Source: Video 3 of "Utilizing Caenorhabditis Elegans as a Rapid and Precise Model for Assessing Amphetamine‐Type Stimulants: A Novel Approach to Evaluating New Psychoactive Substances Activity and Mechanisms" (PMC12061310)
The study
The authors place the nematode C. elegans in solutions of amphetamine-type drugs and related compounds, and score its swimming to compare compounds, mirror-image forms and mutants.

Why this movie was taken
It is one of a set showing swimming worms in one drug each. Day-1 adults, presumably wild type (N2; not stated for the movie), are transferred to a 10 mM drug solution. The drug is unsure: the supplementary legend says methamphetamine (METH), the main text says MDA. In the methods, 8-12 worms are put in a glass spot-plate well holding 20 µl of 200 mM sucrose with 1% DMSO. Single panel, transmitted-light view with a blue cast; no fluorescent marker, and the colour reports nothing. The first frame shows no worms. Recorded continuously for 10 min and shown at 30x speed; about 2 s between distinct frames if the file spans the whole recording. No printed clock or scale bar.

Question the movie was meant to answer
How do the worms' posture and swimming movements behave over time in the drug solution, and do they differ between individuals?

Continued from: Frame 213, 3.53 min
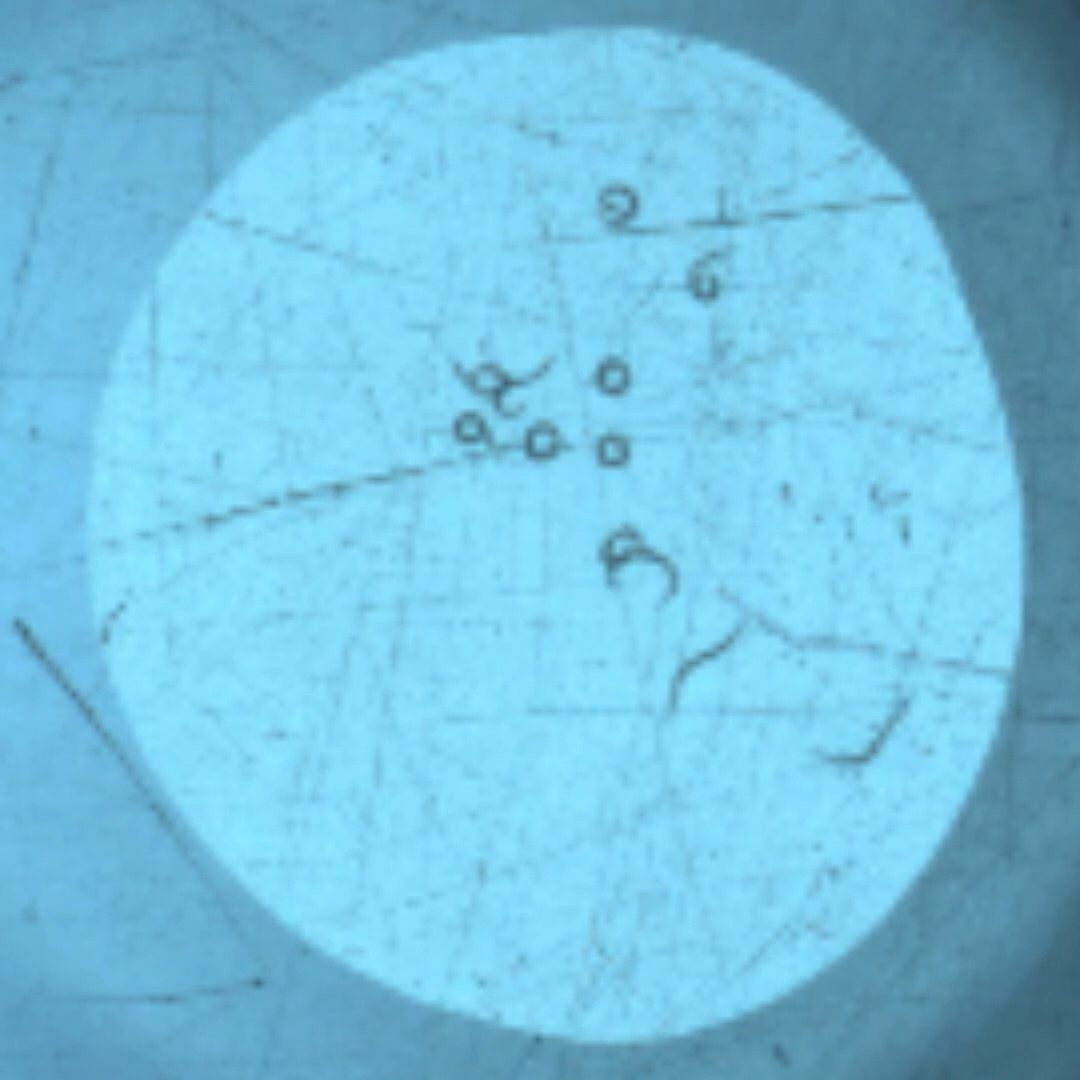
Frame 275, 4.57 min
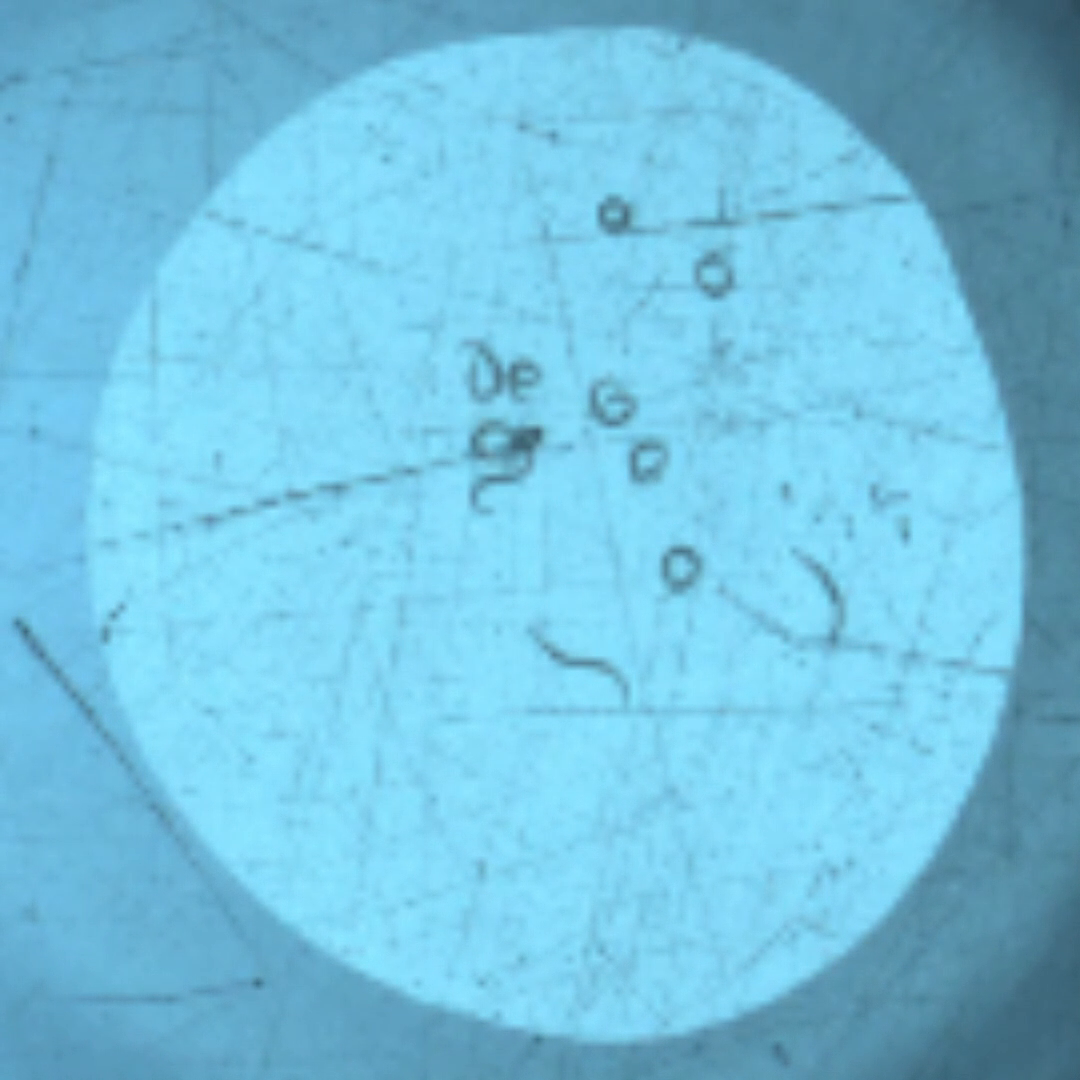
Coiling reaches its fullest extent so far and then partly breaks again, so the motor bias fluctuates rather than steadily wearing off. By 3.70 min about ten of twelve worms are curled, and until 4.22 most form nearly closed rings rather than the earlier tailed loops. The one-sided contraction now probably involves most of the body. This re-coiling weakens my suggestion that the worms were adapting.

The rings are not rigid: the uppermost worm opens into a hook and recloses, while the lowest ring opens into a flat-topped arch at 3.93 and is a ring again by 4.00. By 4.40 and 4.57, several worms in the crowded group unfold into hooks, arcs and an S. Contact could trigger this, but overlaps hide who moves first.

Two worms keep bending, though after about 4.2 min they travel little; one bends to opposite sides between 4.22 and 4.57, so alternation survives in them. In other work, mutants deficient in acetylcholine transport also coil (PMC8664489); cholinergic imbalance downstream of amine signalling is therefore plausible but untested here.

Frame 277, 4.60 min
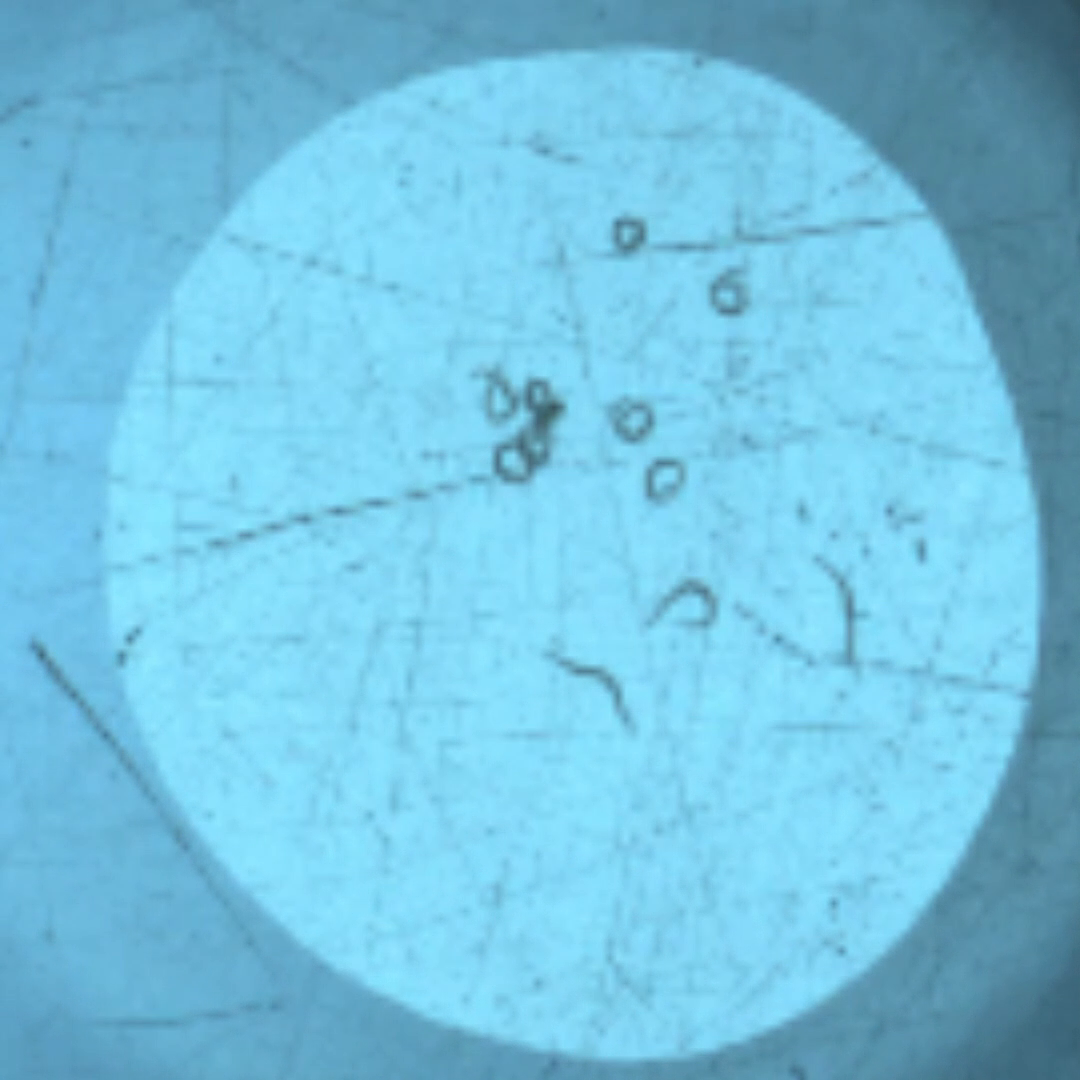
The coiled worms show that one-sided contraction can release or return within about 2 s, and that each animal does this on its own schedule. The lowest ring opens into a hook with one straightened arm, while in the crowded group a hook closes into a tailed loop and the worm that had just formed an S is gone from its place, probably coiled again among its neighbours. The second-highest ring loosens into a loop with a short tail.

The lowest worm opens with no neighbour touching it in either frame, so contact is not needed for uncoiling, which weakens my suggestion that it triggered the unfolding. Opposite changes at the same moment also argue against a shared cue such as a jolt: the whole well shifts here, but worms respond in different directions. Fluctuating motor drive within each animal fits better.

The two uncoiled worms change shape only modestly and, once that shift is discounted, barely travel.

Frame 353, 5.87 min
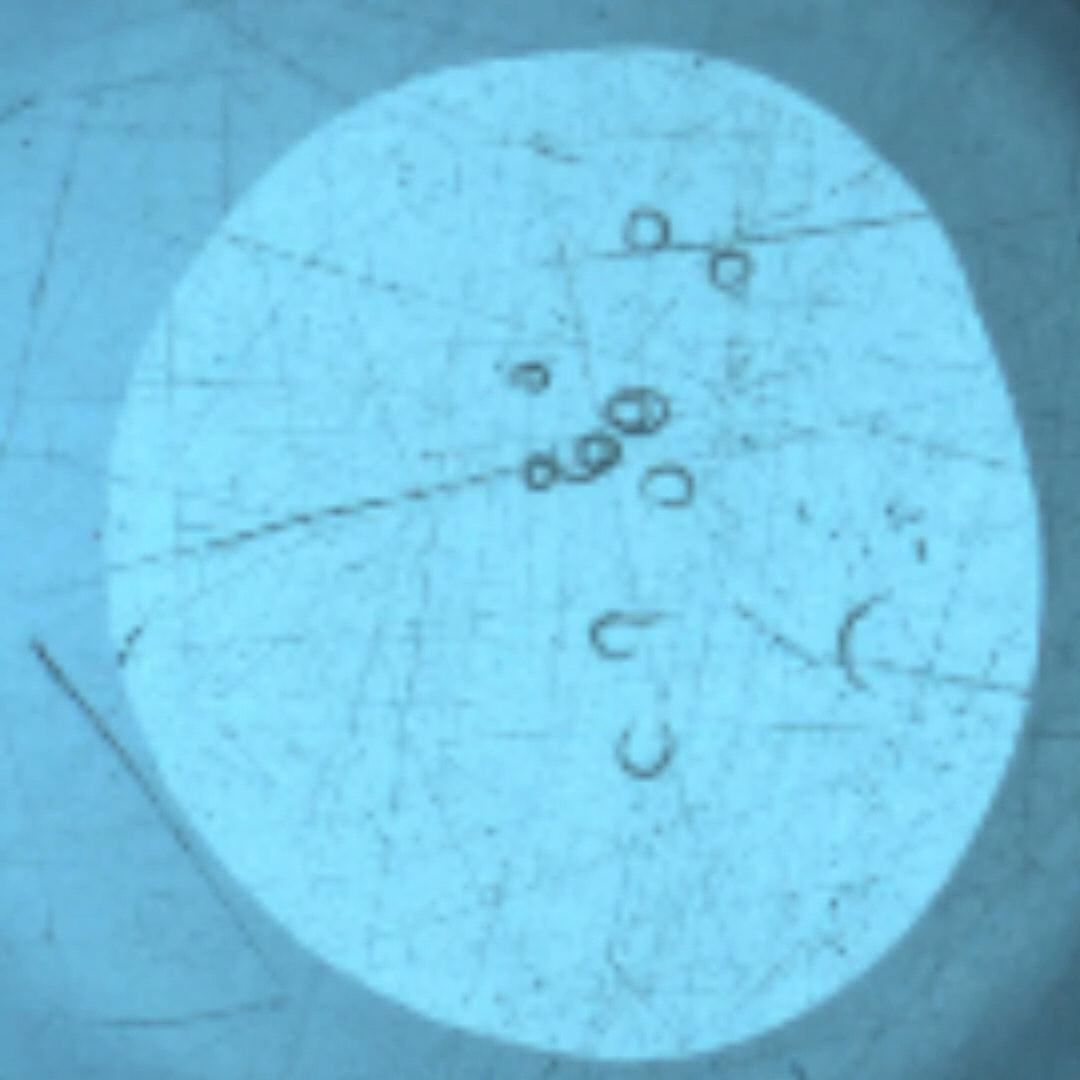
The motor circuit in most worms still favours one side of the body, but its strength keeps varying, and after nearly six minutes there is no general recovery. About eight of roughly twelve animals remain curled. In the crowded group, several bodies unfold together around 5.23 min and are rings again by 5.45, and one of them ends up overlapping the neighbouring ring. The two uppermost worms stay near their places, yet both can let go: the second opens into a wide hook at 4.73, then tightens into its smallest coil by 4.80, and the top one opens at 5.02. Both rings are wider by 5.87.

Coiling also comes in grades. One isolated ring opens into a hook, recloses, then becomes an open C seen at 5.45, 5.65 and 5.87. The lowest worm, which had been bending freely, holds one U-shaped arc in almost the same place from 5.60 to 5.87 min. Some 16 s without a stroke is a pause, not swimming: a weak one-sided hold or a brief spell of immobility.

Two worms still move freely. The one nearest the edge bends to both sides, while the other closes into a ring at 5.45 and reopens by 5.53. The two lower worms come too close to track with certainty, so this may be the former coiler relapsing or a swimmer succumbing briefly.

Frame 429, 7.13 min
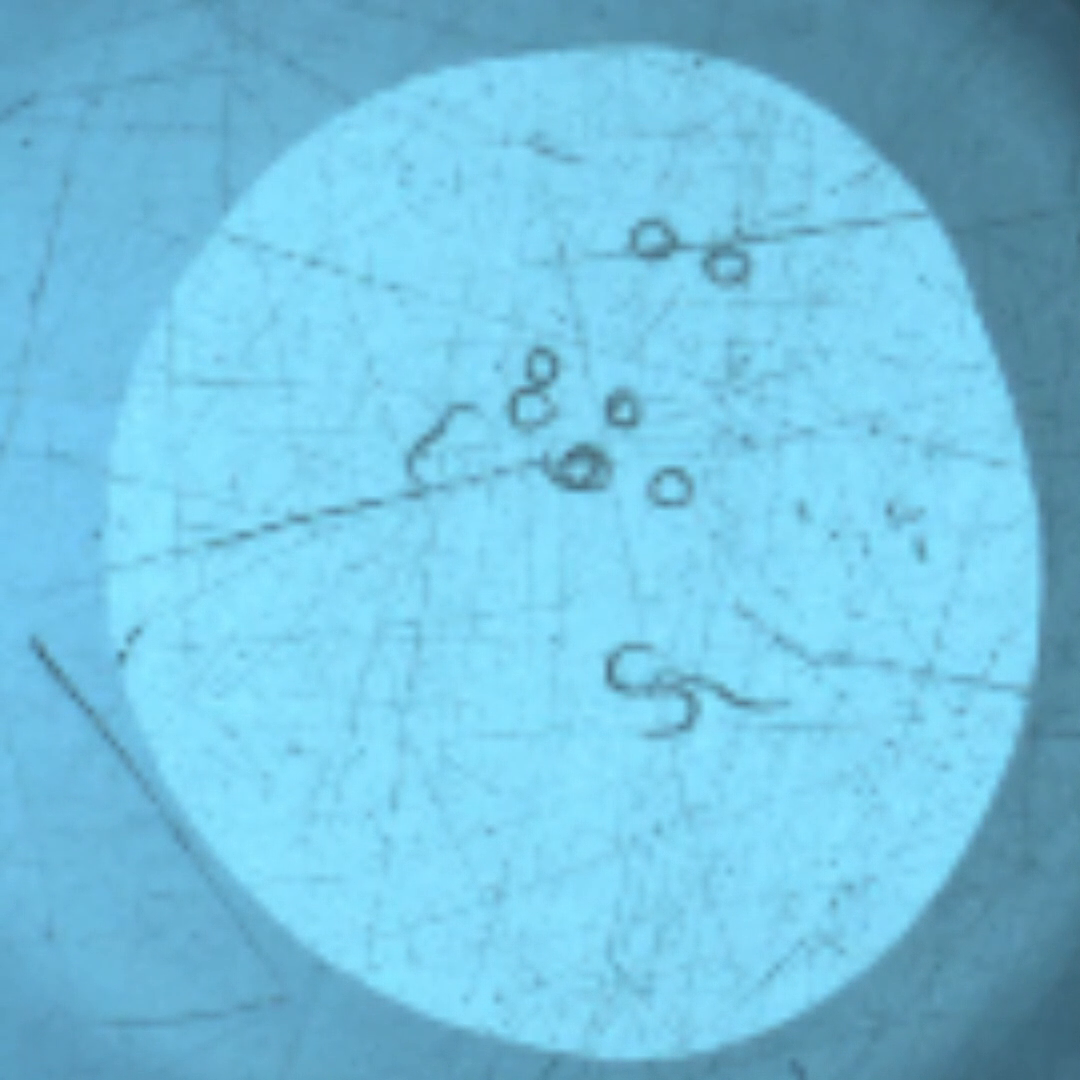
The drug-exposed worms keep cycling between one-sided contraction and bending to both sides, with no general recovery after seven minutes. The isolated worm I described as in an open C unfolds into a hooked shape at 6.20 min, closes into a ring by 6.27 and stays one. Conversely, a worm beside the crowd uncoils by 6.50, rolls back into a ring at 6.60, then opens for the rest of the interval, passing from a C to a long arc and a sinuous posture with both ends bent. It shifts little, so bending has returned without effective propulsion. Even the second of the uppermost rings opens into a C from about 6.57 to 6.70 before reclosing.

The two lower worms are hooks at first, both rings at 6.73 and nearly so at 6.93, then open again by 7.13, one as an S. Both can therefore coil. Probably only the worm formerly nearest the edge, now beside them, still avoids rings.

About eight worms stay coiled. Movement is nevertheless draining away: about a fifth of the worms' outline shifts within 2 s, against about a quarter in the previous interval and nearly two-thirds at the start. Unstable dorsoventral balance is thus combined with a gradual loss of activity; the molecular target remains unresolved.

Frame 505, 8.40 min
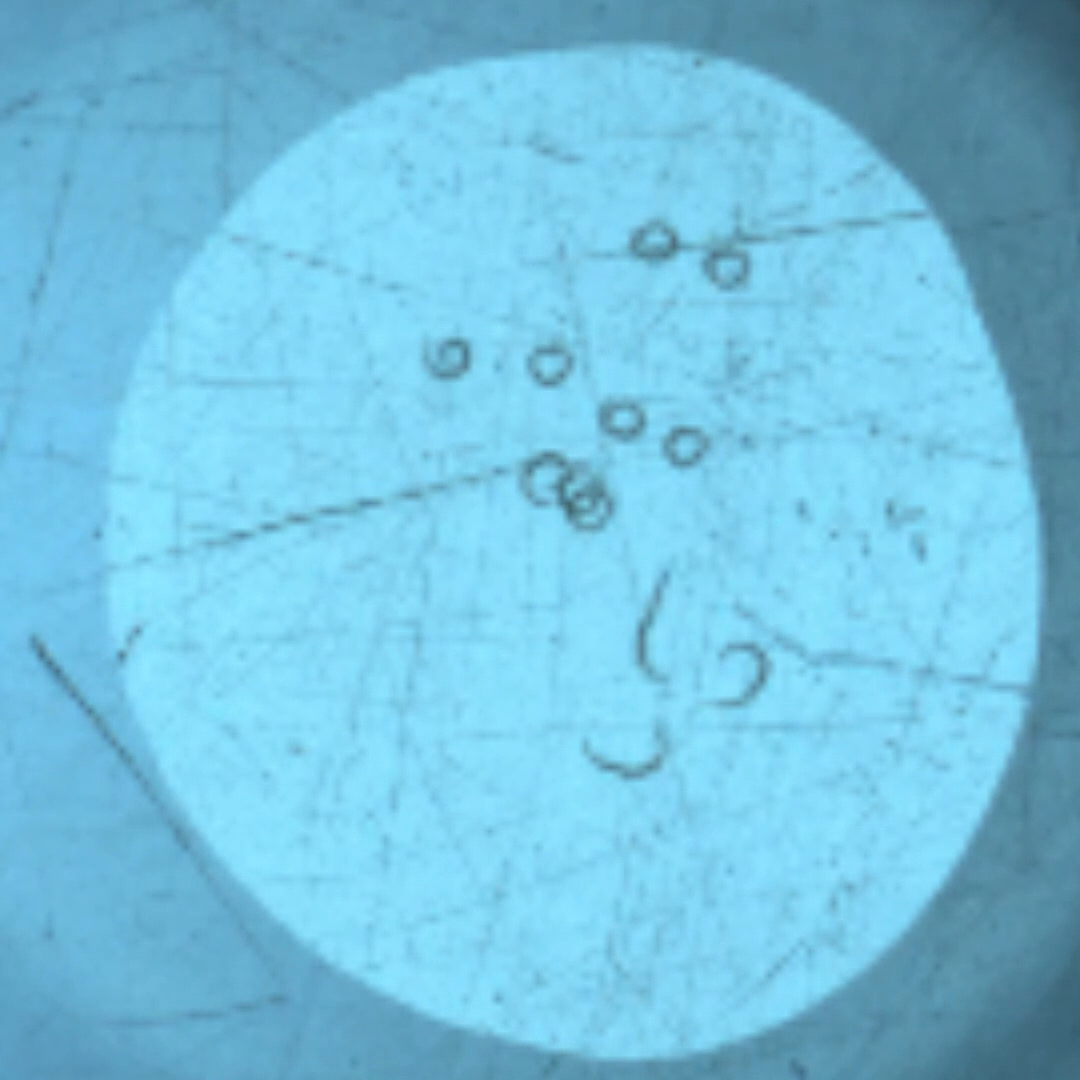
The worms keep relapsing: dorsoventral alternation comes back in bouts but does not last. The worm that was sinuous beside the crowd is a ring by 7.20 min, so its bending at 7.13 was not the start of recovery. From about 7.47, worms in the crowded group unfold again. One moves clear of its neighbours while passing between S or hook shapes and rings, with rings at 7.80, 7.93, 8.13 and 8.27; it alternates, but slowly and to excess. By 8.40 it is a spiral and its partner is nearly closed, which leaves about nine of twelve curled. The nearby ring also opens to a hook and recloses, while both uppermost worms stay rings.

The lowest worm holds a shallow upward-open arc in one place from about 7.43 through 8.40. It makes no visible stroke, but its ends drift apart to roughly twice their distance. That is the slow unloading expected if one-sided contraction is fading and the cuticle is straightening the body, so this worm may be nearer to true paralysis than the coilers. A steady weak bias is the alternative. Its two neighbours still alternate between ring, S and nearly straight postures. Crossings hide which of the three had avoided coiling, so that exception can no longer be followed.

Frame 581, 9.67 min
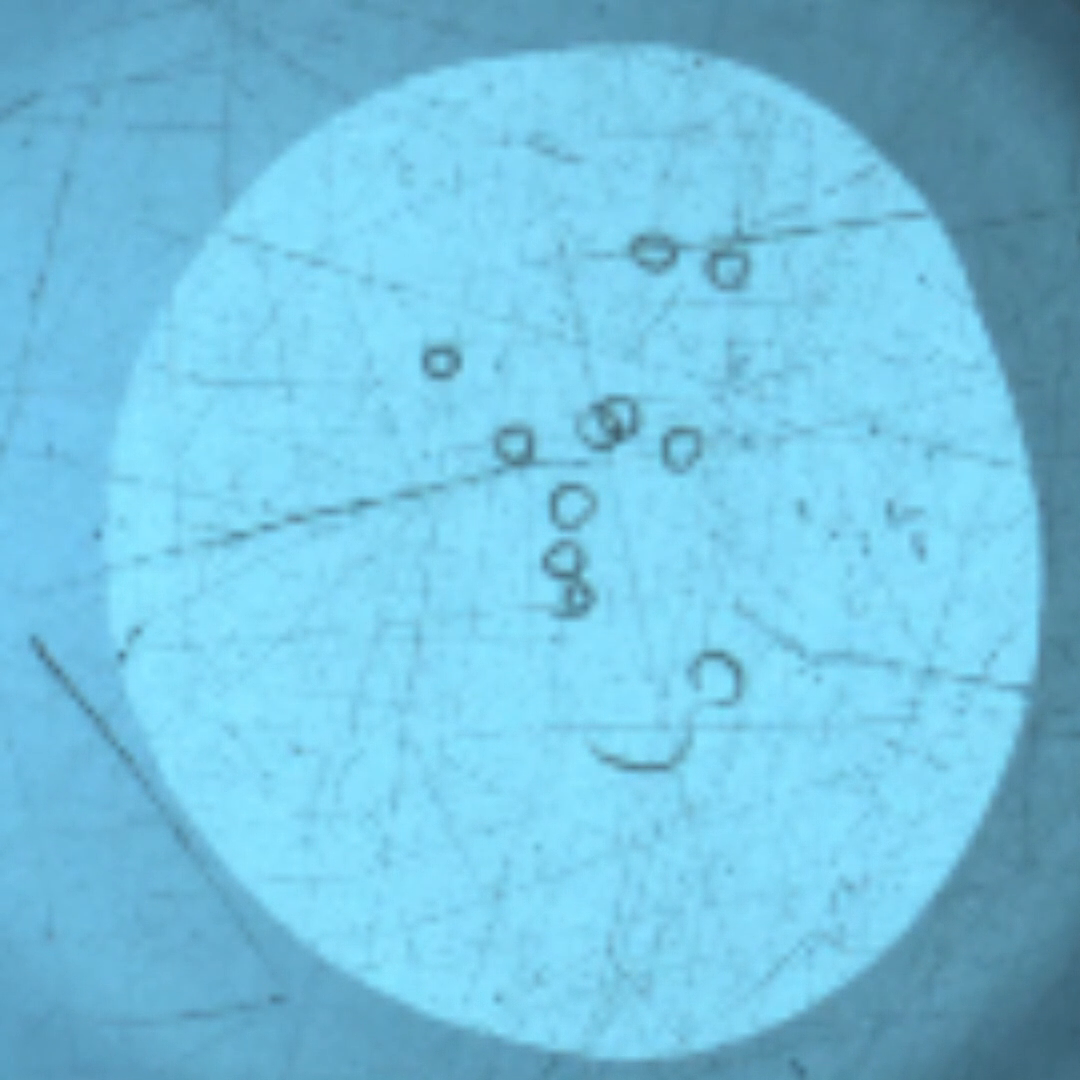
One-sided contraction regains most of the population, and the worms become nearly still: about ten of twelve are curled at 9.67 min, matching the earlier peak. After 9 min only about 5% of their outline shifts within 2 s, a third of the level in the previous interval. One of the lower pair moves toward the crowded group, joins it as a ring by 8.80 and winds into a compact coil by 8.87. It springs open into an arc at 9.30 and is coiled again 2 s later. Its former neighbour still cycles, from S to ring, to a hooked shape with a trailing end near 9.00, back to a ring, hooked again at 9.53 and then a C.

Brief openings occur elsewhere too: one ring unrolls almost straight at 8.50, a crowd worm opens at 8.67 and again from 9.07 to 9.17, and the isolated coil becomes a U at 9.60. Each recloses within seconds, so the coils are not limp and the opposing drive is not abolished, only brief. The lowest worm keeps its shallow arc, now for over two minutes, still spreading slightly.

Fewer and shorter bouts with long still periods suggest a deepening loss of swimming on top of the imbalance. Neither the drug's target nor any vehicle effect can be settled here.

